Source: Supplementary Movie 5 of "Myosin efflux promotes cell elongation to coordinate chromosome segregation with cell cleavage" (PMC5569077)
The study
The authors film dividing neuroblasts (neural stem cells) in dissected Drosophila third-instar larval brains, and study non-muscle myosin II and cell shape during mitotic exit. Neuroblasts normally divide asymmetrically into a large neuroblast and a small ganglion mother cell.

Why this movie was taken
Pebble (Pbl, the fly Ect2) is the RhoGEF that activates Rho1, and it is normally nuclear in interphase. This cell is a pbl mutant neuroblast carrying a transgene for Pbl with a mutated nuclear localisation signal (Pbl-NLSmut), made to impair its nuclear import. Its chromosomes are of normal length. Left: maximum projection of H2Az::mRFP (red, chromatin) and Sqh::GFP (grey, myosin regulatory light chain). Right: DIC of the same field. Neighbouring cells are also visible. Clock is min:s, from 00:00 (anaphase onset) to 14:20, with 20 s between frames. No scale bar is visible in the frames supplied.

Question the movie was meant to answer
In a cell with this altered Pbl, where is myosin over time during and after division, and what shape do the daughter cells take?

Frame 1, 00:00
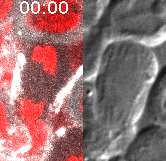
This neuroblast is in anaphase and is assembling its contractile machinery before the furrow has closed in. Its sister chromatids form two well-separated H2Az masses, and arms on one mass still trail toward the midzone, so segregation is well advanced even though the clock reads anaphase onset. Sqh reports myosin II concentrated in two broad bands along the lateral cortex, the edges of an equatorial belt, with little at the pole beyond the upper chromatids. The other pole is obscured by neighbouring cells. DIC shows an elongated cell that tapers toward that pole, probably the future ganglion mother cell side, without a deep furrow.

In normal neuroblasts, the spindle midzone and cortical polarity cues position the furrow. Pebble, brought to the equatorial cortex by centralspindlin, activates Rho1, which drives actin assembly and myosin activation through Rho kinase. As nuclei re-form, import withdraws Pebble from the cytoplasm, which should help to end Rho1 signalling.

The belt alone does not show that Pbl-NLSmut works. A pbl mutant neuroblast filmed in the same study (Supplementary Movie 3), described without the transgene, also forms an equatorial belt, so residual Pebble could be enough. The test comes later: if Pebble stays outside the nuclei, does myosin persist on the cortex and deform the daughters?

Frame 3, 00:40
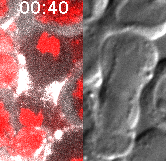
The cell is now gathering its equatorial myosin into a narrower contractile ring and beginning to furrow. Within the first 20 s, Sqh withdraws from much of the upper flank on one side, and by 00:40 both broad bands have become thick accumulations nearer the lower chromatids. Their inner edges approach each other, but the DIC outline narrows only modestly; a tilted or curved ring seen in projection may make closure look more advanced.

The accumulation probably combines local Rho1-driven recruitment with cortical flow and contraction; Sqh intensity alone cannot separate these. The low-myosin upper pole is probably more compliant, helping the cell lengthen as the H2Az masses move farther apart and the trailing arms shorten into the upper mass. The furrow's position leaves more cytoplasm on the upper side, consistent with the expected asymmetric division. Pbl-NLSmut therefore appears compatible with ring focusing and early ingression, while effects on post-mitotic myosin remain untested.

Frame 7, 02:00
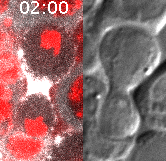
The cell is constricting its myosin ring, dividing its cytoplasm into a large upper neuroblast-side lobe and a smaller, probable ganglion mother cell lobe. The two Sqh accumulations nearly meet by 01:00, join by 01:20 and then shorten into a dense block. A maximum projection overlays the near and far sides of the ring, so this does not prove closure. DIC still shows a neck at 02:00, roughly half its 00:40 width, so cytokinesis is incomplete.

Constriction probably raises pressure that pushes cytoplasm into the more compliant poles, rounding both lobes while the H2Az masses keep moving apart. A short chromatin arm still hangs from the upper mass, well clear of the neck, so it does not obstruct the furrow.

Most myosin remains at the furrow; Sqh along the upper flank beside it may be residual cortex or a neighbour. Pbl-NLSmut is thus compatible with strong ingression, and there is no clear spread over the daughters yet.

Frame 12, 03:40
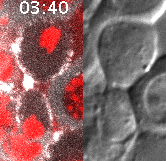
The cell is completing most of its furrow while myosin spreads beyond the equator onto both daughter cortices. The ring narrows to under half its 02:00 width by 03:40, leaving a compact Sqh focus against one side of the neck. In DIC, a boundary advances across the neck from the opposite side, so closure is off-centre, probably because neighbours hold the sides unequally; abscission cannot be judged here.

From 02:20-02:40, Sqh lines the flanks of both daughters well beyond the furrow, reaching the larger one's mid-flanks while the neck is still open, and it persists at 03:40. A neighbour's brief cortical flare at 02:40 adds to one furrow-side flank. Wild-type neuroblasts also send myosin outward from a half-closed ring to the poles, and this efflux needs Pebble (PMC10238489); the pbl mutant cell in Supplementary Movie 3 shows almost none. The spread here is therefore probably restored normal efflux; only its duration could reveal an effect of mislocalised Pebble. The smaller lobe has narrowed from round to tapered, consistent with lateral contraction.

The upper chromatin arm has shortened into its compacting mass, so the myosin spread is not accompanied by chromatin trapped in the furrow.

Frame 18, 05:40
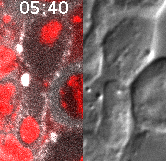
The daughters keep myosin on their flanks and change shape as they begin to rebuild nuclei. In the smaller daughter, flank Sqh disappears nearest the furrow by 04:40 but remains beside the nucleus. In the larger one, it reaches toward the far pole along one flank by 04:00 and along the other by 05:00-05:40. This is consistent with cortical flow or a pole-directed wave of Rho1-driven recruitment. The whole field dims, probably through bleaching, but relative to its cytoplasm the larger daughter's mid-flank Sqh is no weaker at 05:40 than at 03:40, whereas the smaller daughter's has begun to decline. A compact Sqh focus, probably ring remnant, persists at the old furrow.

In the study's wild-type neuroblast (Supplementary Movie 1), polar myosin has cleared about two minutes after the ring compacts, and the daughters stay rounded. That time has now passed here with the larger cortex still lined. The larger daughter narrows from round to angular and tapers toward the furrow, while the smaller becomes columnar, consistent with lateral contraction, though neighbours also press on them. The large neighbour's own cortical flare peaks at 04:20, so it contributes to Sqh on that side.

The smaller H2Az mass smooths from jagged to oval by 04:20; the larger smooths too and starts to dim from about 05:20, suggesting that decondensation begins. Pebble's location remains unseen.

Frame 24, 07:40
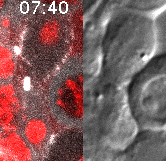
The two daughters now differ: the larger one keeps myosin on its flanks, while the smaller one shifts its own to the far end and then loses most of it. In the larger daughter, Sqh still lines both flanks at 07:40, down into the taper toward the old furrow, four minutes after the ring compacted and about twice as long as in the study's wild-type cell. Its far end rounds out while the furrow side stays tapered, as expected if cortical tension pushes cytoplasm away from the furrow. Persistent Rho1 activation by extranuclear Pebble could maintain this myosin, but neither is imaged, and slow nuclear re-formation could prolong it too.

The smaller daughter's flank Sqh fades by about 06:40, while a cup of Sqh appears around its far end at 06:00-06:40 and then weakens, as if myosin passed toward the pole; adjoining cells may contribute there. It then narrows near the furrow and swells around its nucleus. Contraction of its own flanks therefore explains this late change less well than pressure from the large neighbour, whose separate cortical pulse peaks at 06:00-06:20 and then subsides.

The larger daughter's H2Az grows dim and granular, probably through decondensation; the smaller's stays bright but rounds up. The Sqh remnant persists between them.

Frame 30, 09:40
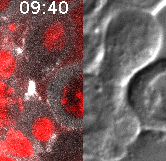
The daughters' myosin pattern now reverses: the larger one clears its cortex while the smaller one rebuilds myosin beside the old furrow. Flank Sqh in the larger daughter drops sharply between 07:40 and 08:00 and is close to cytoplasmic level along its exposed flank by 08:40, so its enrichment was prolonged but temporary. Its nucleus starts to expand from about 08:20. In wild-type neuroblasts, too, cortical myosin leaves as the nuclear envelope reassembles (PMC10238489), so late nuclear re-formation may help set this timing. This daughter nevertheless stays pear-shaped, so neighbouring cells or incomplete relaxation probably hold its taper. The large neighbour has a separate cortical pulse at 08:00-08:40.

In the smaller daughter, Sqh spreads from the remnant from about 08:20-08:40, first on one side and then both, as two short arms capping its furrow-facing end. This end withdraws from the larger daughter, opening a narrow gap along which the remnant lengthens. Renewed local Rho1 activation or escape of ring myosin could supply the arms. Sqh also brightens at the far end at 08:00-08:20, then weakens. By 09:40 DIC shows a rounded bulge around the nucleus and another beyond, possibly a pressure-driven protrusion or an adjacent cell.

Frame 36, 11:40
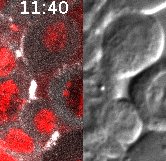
The smaller daughter now gathers myosin at its far end and becomes compact, while the larger one relaxes toward a sphere. An Sqh focus that has sat beside this far end since 00:00 enlarges at 10:00 and extends into a dense band, about twice as long, by 11:00-11:40. One short arm beside the furrow shrinks back to the remnant; the other thins into a faint line along this daughter's flank by 11:20-11:40. As the band grows, the far bulge recedes, the nucleus moves toward the furrow, mostly before 11:00, and the column becomes a compact, rounded cell. This favours the bulge at 09:40 having been the daughter's own protrusion, retracted by local actomyosin as in other blebbing cells. Because the band grows from an older focus at a contact with other cells, however, some of its myosin may be theirs. Local Rho1 activation by extranuclear Pebble could recruit this myosin, but neither is imaged.

The larger daughter loses much of its taper while most of its cortex stays low in Sqh, suggesting that its earlier pear shape was incomplete relaxation. A thin Sqh arc on one flank by 11:40 may belong to a neighbour. The elongated remnant stays in the narrow gap between the daughters, so myosin remains there long after ingression.

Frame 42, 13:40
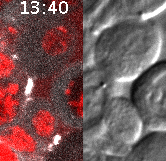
The daughters are settling into rounded interphase shapes as most remaining cortical myosin fades or condenses. The larger daughter shortens along the division axis and broadens, losing nearly all its taper, as expected when its cortex relaxes. It first shows one last weak pulse: a faint Sqh arc appears along its exposed flank, clearest at 12:20 and gone by about 13:00. The arc seen on the opposite flank at 11:40 also fades, but neighbours there make its owner uncertain. Such a brief pulse need not come from altered Pebble: wild-type interphase neuroblasts also show actomyosin patches that form, cross the cortex and disappear (PMC8641948).

In the smaller daughter, the far-end Sqh band breaks up from 12:00 and leaves a compact focus with a small satellite. The cell stays round, so this contraction is probably spent, with no new protrusion visible. The furrow remnant shrinks only slightly and keeps a faint tail along this daughter's flank.

The larger nucleus now shows brighter H2Az spots at its edge, probably heterochromatin standing out as the rest decondenses.

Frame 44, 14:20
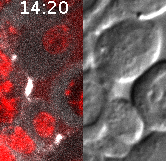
The daughters have nearly settled, with myosin II now confined mostly to compact remnants rather than active cortical bands. In the smaller daughter, the satellite beside the far-end Sqh focus fades by 14:00 and the focus shrinks slightly, supporting a spent contraction whose myosin is disassembling or compacting. The furrow remnant persists, and its tail shortens to a faint tip. The small Sqh focus beside the larger daughter has been there since 00:00, so it is not newly recruited cortical myosin and is more likely an older division remnant or cell contact. Neither daughter visibly changes shape: both stay broadly rounded and unequal in size, with no cortical pulse in the larger one.

Overall, this cell completed furrow ingression, then kept shifting cortical myosin and deformed temporarily before largely recovering. The study's wild-type cell clears polar myosin in about half the time and stays round, and its pbl mutant cell recruits almost none. Functional Pebble remaining outside the nuclei could explain both the return of polar myosin and its persistence without long chromatids; the eventual clearance suggests that another brake, or residual import, limits it. Without Pebble or Rho1 imaging, and with one cell of each kind, that link remains inferred.

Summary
Myosin II first divides this neuroblast, then occupies its daughters' cortices for longer than in the study's wild-type cell. From anaphase (00:00), Sqh gathers into an equatorial ring, presumably through Rho1. The ring cleaves a large neuroblast-side daughter from a smaller, probable ganglion mother cell, with ingression largely complete by 03:40 and no chromatin caught in the neck.

From 02:20-02:40, before closure, Sqh also spreads along both daughters' flanks. Such efflux is normal and Pebble-dependent (PMC10238489); its persistence and the shape change are what stand out. The larger daughter keeps lateral myosin through 07:40, loses it abruptly by 08:00-08:40, and then shows only weak arcs until about 13:00. The smaller daughter's flank myosin fades by about 06:40, with a brief far-end cup at 06:00-06:40. Sqh reappears beside the furrow around 08:20-09:40, and a far-end band forms at 11:00-11:40 as the cell shortens from both ends.

By 14:20 both are broadly rounded and unequal, with Sqh mostly in foci. Extranuclear Pebble sustaining Rho1 could explain the prolonged phase; the final recovery implies that myosin activity is still limited somehow.

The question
Myosin is at the equator and furrow during early division (00:00-02:00), then on the daughter flanks as the furrow closes and while nuclei re-form. At 07:40 it lines the larger daughter, which is pear-shaped and tapers toward the old furrow, while the smaller is narrow near the furrow and swollen around its nucleus. Both have largely rounded by 11:40-14:20, with the compact remnant still between them.

The movie answers the descriptive question clearly for the larger daughter and partly for the smaller, whose boundaries and far-end myosin overlap neighbours. In the study's other movies, a wild-type cell with normal chromatids clears polar myosin about two minutes after its ring compacts and stays round (Supplementary Movie 1), against about four minutes and temporary deformation here. A pbl mutant cell recruits almost no polar myosin and its daughters stay round, although its trailing chromatids complicate the comparison (Supplementary Movie 3). This supports a role for the altered Pebble, but each is a single cell, Pebble and Rho1 are not imaged, and pbl mutant cells with normal Pebble restored are not shown.

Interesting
A large neighbour with an interphase-like nucleus shows cortical Sqh flares around 02:40, 04:20, 06:00-06:20 and 08:00-08:40, roughly two minutes apart. Wild-type interphase neuroblasts also have pulsing cortical actomyosin that deforms the cell (PMC8641948), so this may be normal behaviour. The pulses are fairly certain; whether altered Pebble strengthens them, or the dividing cell triggers them, is open. Image a Rho1 sensor in interphase neuroblasts with wild-type or mutant Pebble.

Sqh foci already lie near the smaller daughter's future far end and beside the larger daughter at 00:00, and both persist to the end. The far-end band at 11:00-11:40 grows from the first, so it may form at an older division remnant or contact, or belong partly to a neighbour. Confidence in their identity is low; label membranes and midbodies, and track the preceding division.

The larger daughter's H2Az starts to dim only around 05:20 and its nucleus to expand around 08:20, just as its flank myosin goes; the wild-type cell starts both near ring closure. Slow nuclear re-formation could therefore prolong cortical myosin, or share a cause with it. The difference is tentative because the H2Az signal is near saturation early. The smaller nucleus stays compact and brighter, but it does so in the wild-type cell too, so that inequality is probably normal. Measure nuclear volume and an import reporter alongside Pebble.

